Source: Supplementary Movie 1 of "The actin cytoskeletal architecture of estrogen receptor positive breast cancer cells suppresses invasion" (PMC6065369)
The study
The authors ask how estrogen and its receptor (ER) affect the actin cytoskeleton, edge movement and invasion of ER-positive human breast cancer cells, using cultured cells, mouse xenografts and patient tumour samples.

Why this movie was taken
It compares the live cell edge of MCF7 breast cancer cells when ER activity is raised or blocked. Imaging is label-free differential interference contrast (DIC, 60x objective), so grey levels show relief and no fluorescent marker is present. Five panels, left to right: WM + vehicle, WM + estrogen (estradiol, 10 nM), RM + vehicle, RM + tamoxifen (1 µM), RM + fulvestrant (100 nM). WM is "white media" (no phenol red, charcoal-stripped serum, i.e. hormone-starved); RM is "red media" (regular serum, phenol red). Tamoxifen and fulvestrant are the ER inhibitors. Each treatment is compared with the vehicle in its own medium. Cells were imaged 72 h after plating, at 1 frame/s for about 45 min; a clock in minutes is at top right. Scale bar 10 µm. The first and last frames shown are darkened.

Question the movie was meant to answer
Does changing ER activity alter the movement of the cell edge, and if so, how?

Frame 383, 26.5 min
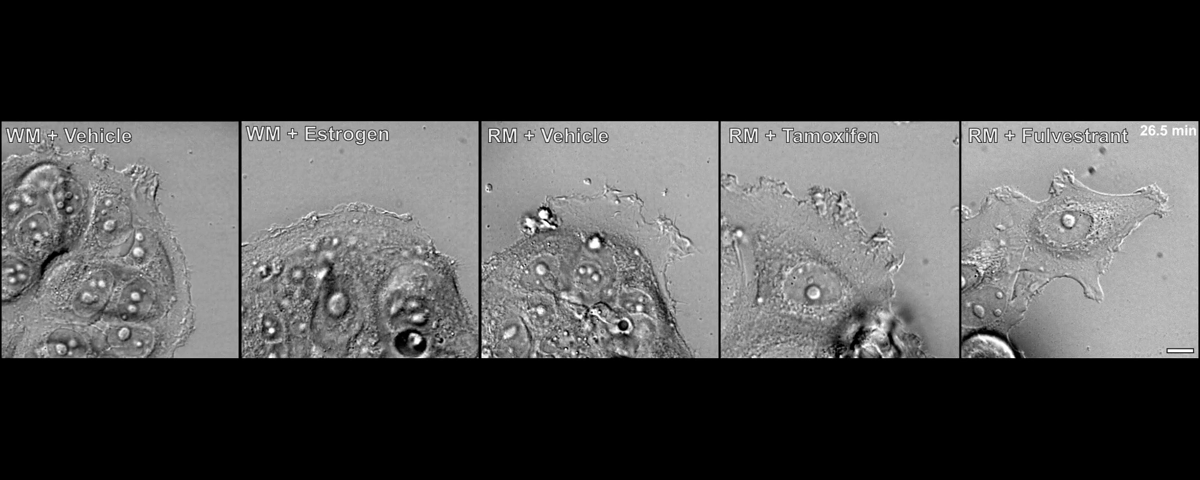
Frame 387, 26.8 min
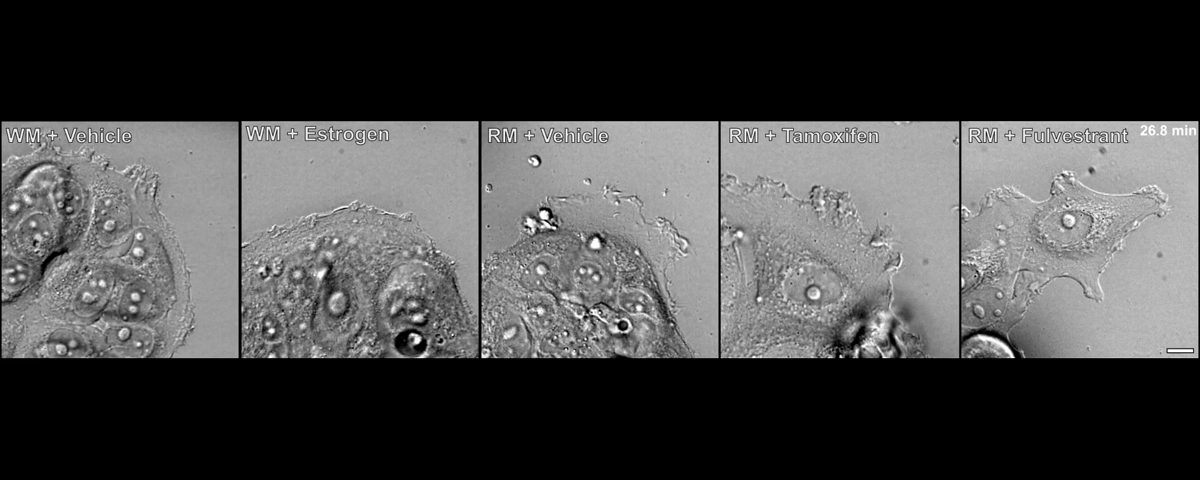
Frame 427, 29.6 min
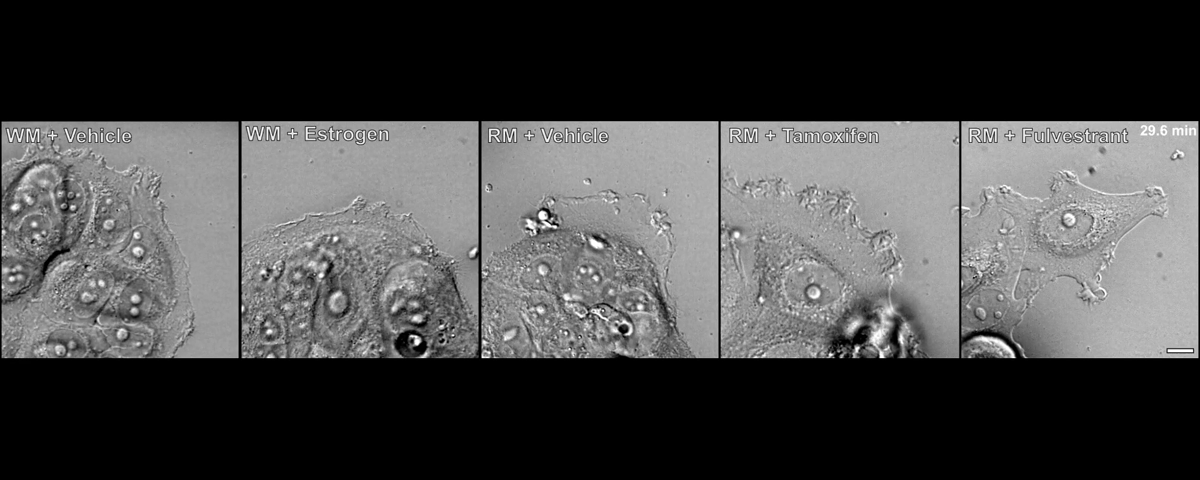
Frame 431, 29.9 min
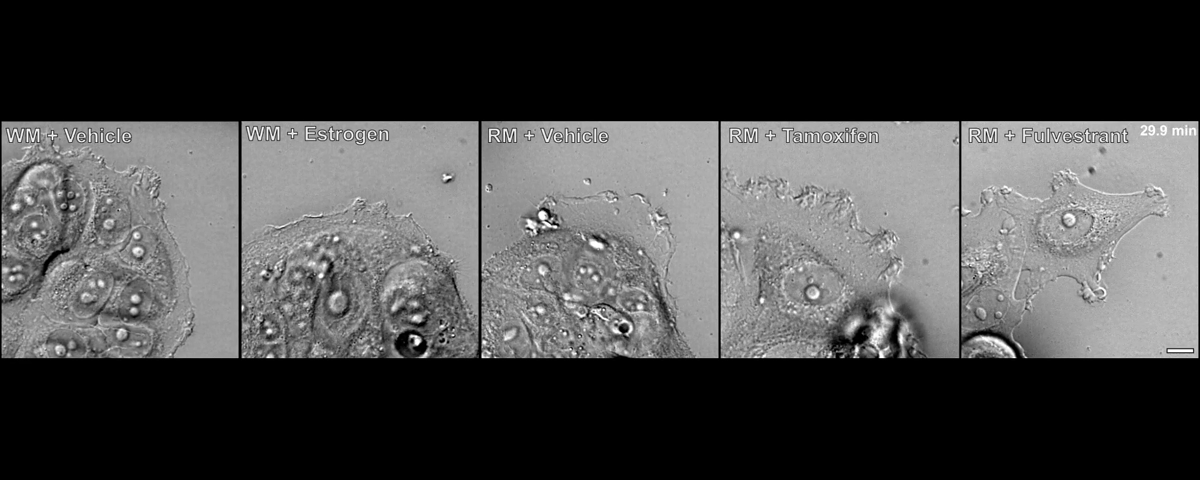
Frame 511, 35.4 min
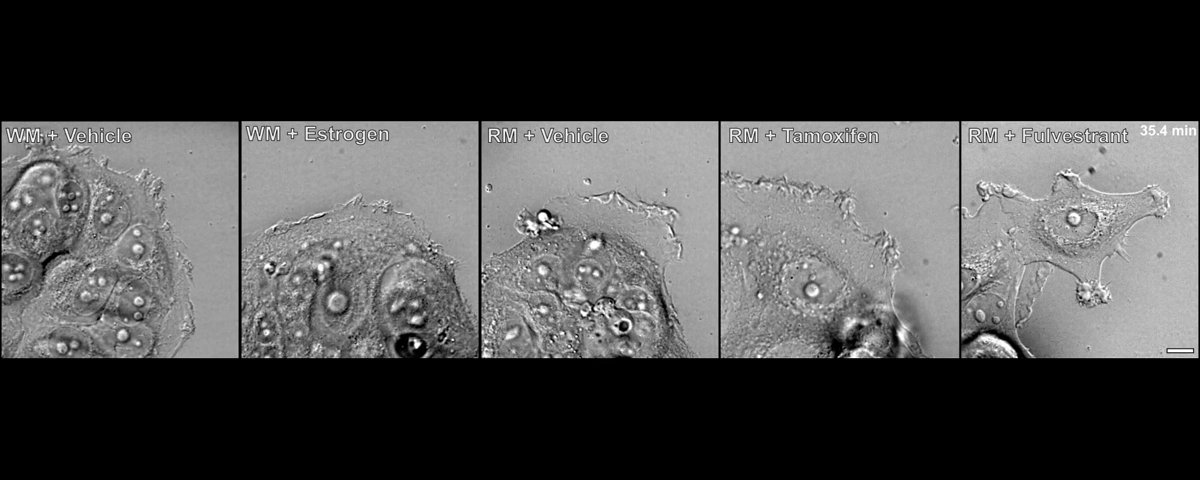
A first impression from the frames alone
A ruffle appears to travel along the arc and feed the rosette at the held corner. Seen: a compact fold lies near the far corner at 26.5-26.8 min. A tuft is lower on the arc at 27.9 and 29.2 min. Between 29.2 and 31.7 min folds appear progressively closer to the process, and by 33.1 min they have joined the cap, which becomes the rosette. The last leg covers very roughly 8 µm in 2.5 min by eye. The notes treat the rosette as membrane piling up locally, so lateral delivery is an added source. At 1.7-3.6 min a sheet on the opposite arc also swept to the same tip. Inference: concave arcs may guide lateral actin waves towards an anchored corner. Lateral and circular actin waves are known in other cells. One-way transport into a corner along a tensed arc, under ER loss, is not explained by the background. The alternative is independent folds that switch on in sequence.

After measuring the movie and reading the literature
Ruffling advances to a corner, folds do not
In one fulvestrant-treated breast cancer cell, a zone of ruffling advanced along the edge toward a corner in both of the two times that corner's ruffle cluster formed, but the folds near the corner stayed put or moved back, so the movie shows ruffles switching on in sequence rather than being delivered.

What the claim most needs could not be run: a membrane or actin marker, and more than one cell. Everything below is 1 cell with 2 episodes of ruffle-cluster formation at one corner.

Did a ruffle travel along the concave edge and feed the corner? I straightened the arc and made the kymograph the first reader asked for.

The movement of the ruffling zone is real and happens in 2 of 2 episodes. Between 26.8 and 30.1 min a tuft shifts about 7 µm toward the corner at 2.0-2.7 µm/min, leaving a smooth edge behind. Early in the movie (frames 25-61) another zone on the same arc advances at 2.4 µm/min, its front at 4.1, while a second sheet comes along the opposite arc. Drift and repeated frames do not explain this.

The folds do not travel with the zone near the corner. Texture in neck and cap moves backward at 0.3-2.3 µm/min in both episodes, though the tracker recovers the sign of imposed motion and 55-82% of its speed. The exception is the young tuft in the second episode, whose texture moves tipward at 0.8 µm/min, or 1.45 by a weaker variant. Visible folds are therefore not delivered over the last stretch; membrane flow itself is unmeasured.

Other parts of the account narrow. The fold near the far corner stays where it is and fades. In the second episode the cap becomes active while the tuft is about 10 µm away, with a sheet opening on its other side; in the first the tip is a bare spike until zones from both sides approach. Traffic is not strictly one-way: of 8 arc bursts, 4 drift tipward, 2 away, 2 stay, and 1 reaches the cap.

The best account is ruffles switching on in sequence toward the corner. Whether a signal links them is open: two similar episodes favour it, the many bursts that go nowhere do not.

ER loss is untested. A drifting zone also appears in an EVL-knockdown cell without fulvestrant, on a convex edge; advance into a corner was not seen in 3 other movies, none with matching geometry.

The paper measures ruffles only across the edge. Ruffles travelling around the periphery are described in microglia and corner-restricted protrusion in fibroblasts. What is left is a modest new case, with zone and fold speeds told apart.

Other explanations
1) Material delivery of folds along the arc into the rosette: about 8%. For: zone reaches the cap in 2 of 2 episodes; early tuft texture moves tipward. Against: backward texture in neck and cap in 2 of 2; cap already active in episode 2. Membrane flow below DIC contrast is not excluded.
2) Linked ignition, a lateral excitation wave (subtype of the best explanation): about 40%. For: 2 of 2 episodes, contiguous zone, smooth edge left behind, both arcs converge in episode 1. Against: 7 of 8 arc blobs do not reach the cap, and in episode 2 a loop at pos 90 and the cap light up ahead of the front.
3) Unlinked bursts that happen to line up (other subtype): about 35%. For: mixed slopes of other bursts, separate onsets in episode 2. Against: the same order occurs twice.
4) Artefact (drift, focus, repeated frames, fixed arc mask while the edge moves): under 5% for the zone shift, which is visible in raw frames. Edge motion under the fixed mask could bias texture speeds somewhat, and in episode 1 the spike reshapes into a cap, so part of the leading-border speed may be outward growth of the tip.
5) ER-loss specific behaviour: untested; one fulvestrant cell, and a zone drift also in one non-fulvestrant cell.

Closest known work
Nearest: PMC6705860 (opened), microglia: states that membrane ruffles emanate from the leading edge, travel around the cell periphery and fold back. Same: along-edge movement of ruffling with fold-back. Left as new: the case in a fulvestrant-treated MCF7 cell, on a concave arc ending at a corner, with zone and texture speeds measured separately.
PMC3237434 (opened), fibroblasts on square islands: ruffling around the periphery becomes restricted to corners with focal adhesions. Differs: imposed shape; no travelling tuft in the passages read.
PMC13135601 (opened): estradiol and actin optical flow in endometriotic cells; no edge-guided ruffle movement in the passages read.
PMC3305346 (abstract only): Dictyostelium curvature waves along the boundary, about 35 µm/min without surface contact. PMC6413885 and PMC5481797, abstracts only: propagating cortical waves and circular dorsal ruffle fronts.
No search returned ruffle movement into a corner in MCF7 cells.

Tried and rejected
My first draft called the corner self-starting and the sloped band a single event. Re-checking frames 25-69 overturned both as general statements: episode 1 shows a second advancing zone, and the cap there forms as zones from both sides approach. Self-starting holds in 1 of 2 episodes.
Directional-asymmetry scores along automatic edges of 16 panels gave |z|>3 of both signs in nearly every panel, including estrogen and vehicle; several outlines included labels or background, so no treatment comparison is drawn. Movie 6 centroid is not monotonic (167, 145, 207 px), so its speed is indicative only. Tip-zone asymmetry at long lags is positive (z about +1.9, ds 8) while short lags are negative (z to -21), consistent with slow cap extension over backward folds. Texture tracking under-recovers imposed speeds (55-82%), so speeds are low estimates but keep their sign. The original 1 frame/s data are not in the file.

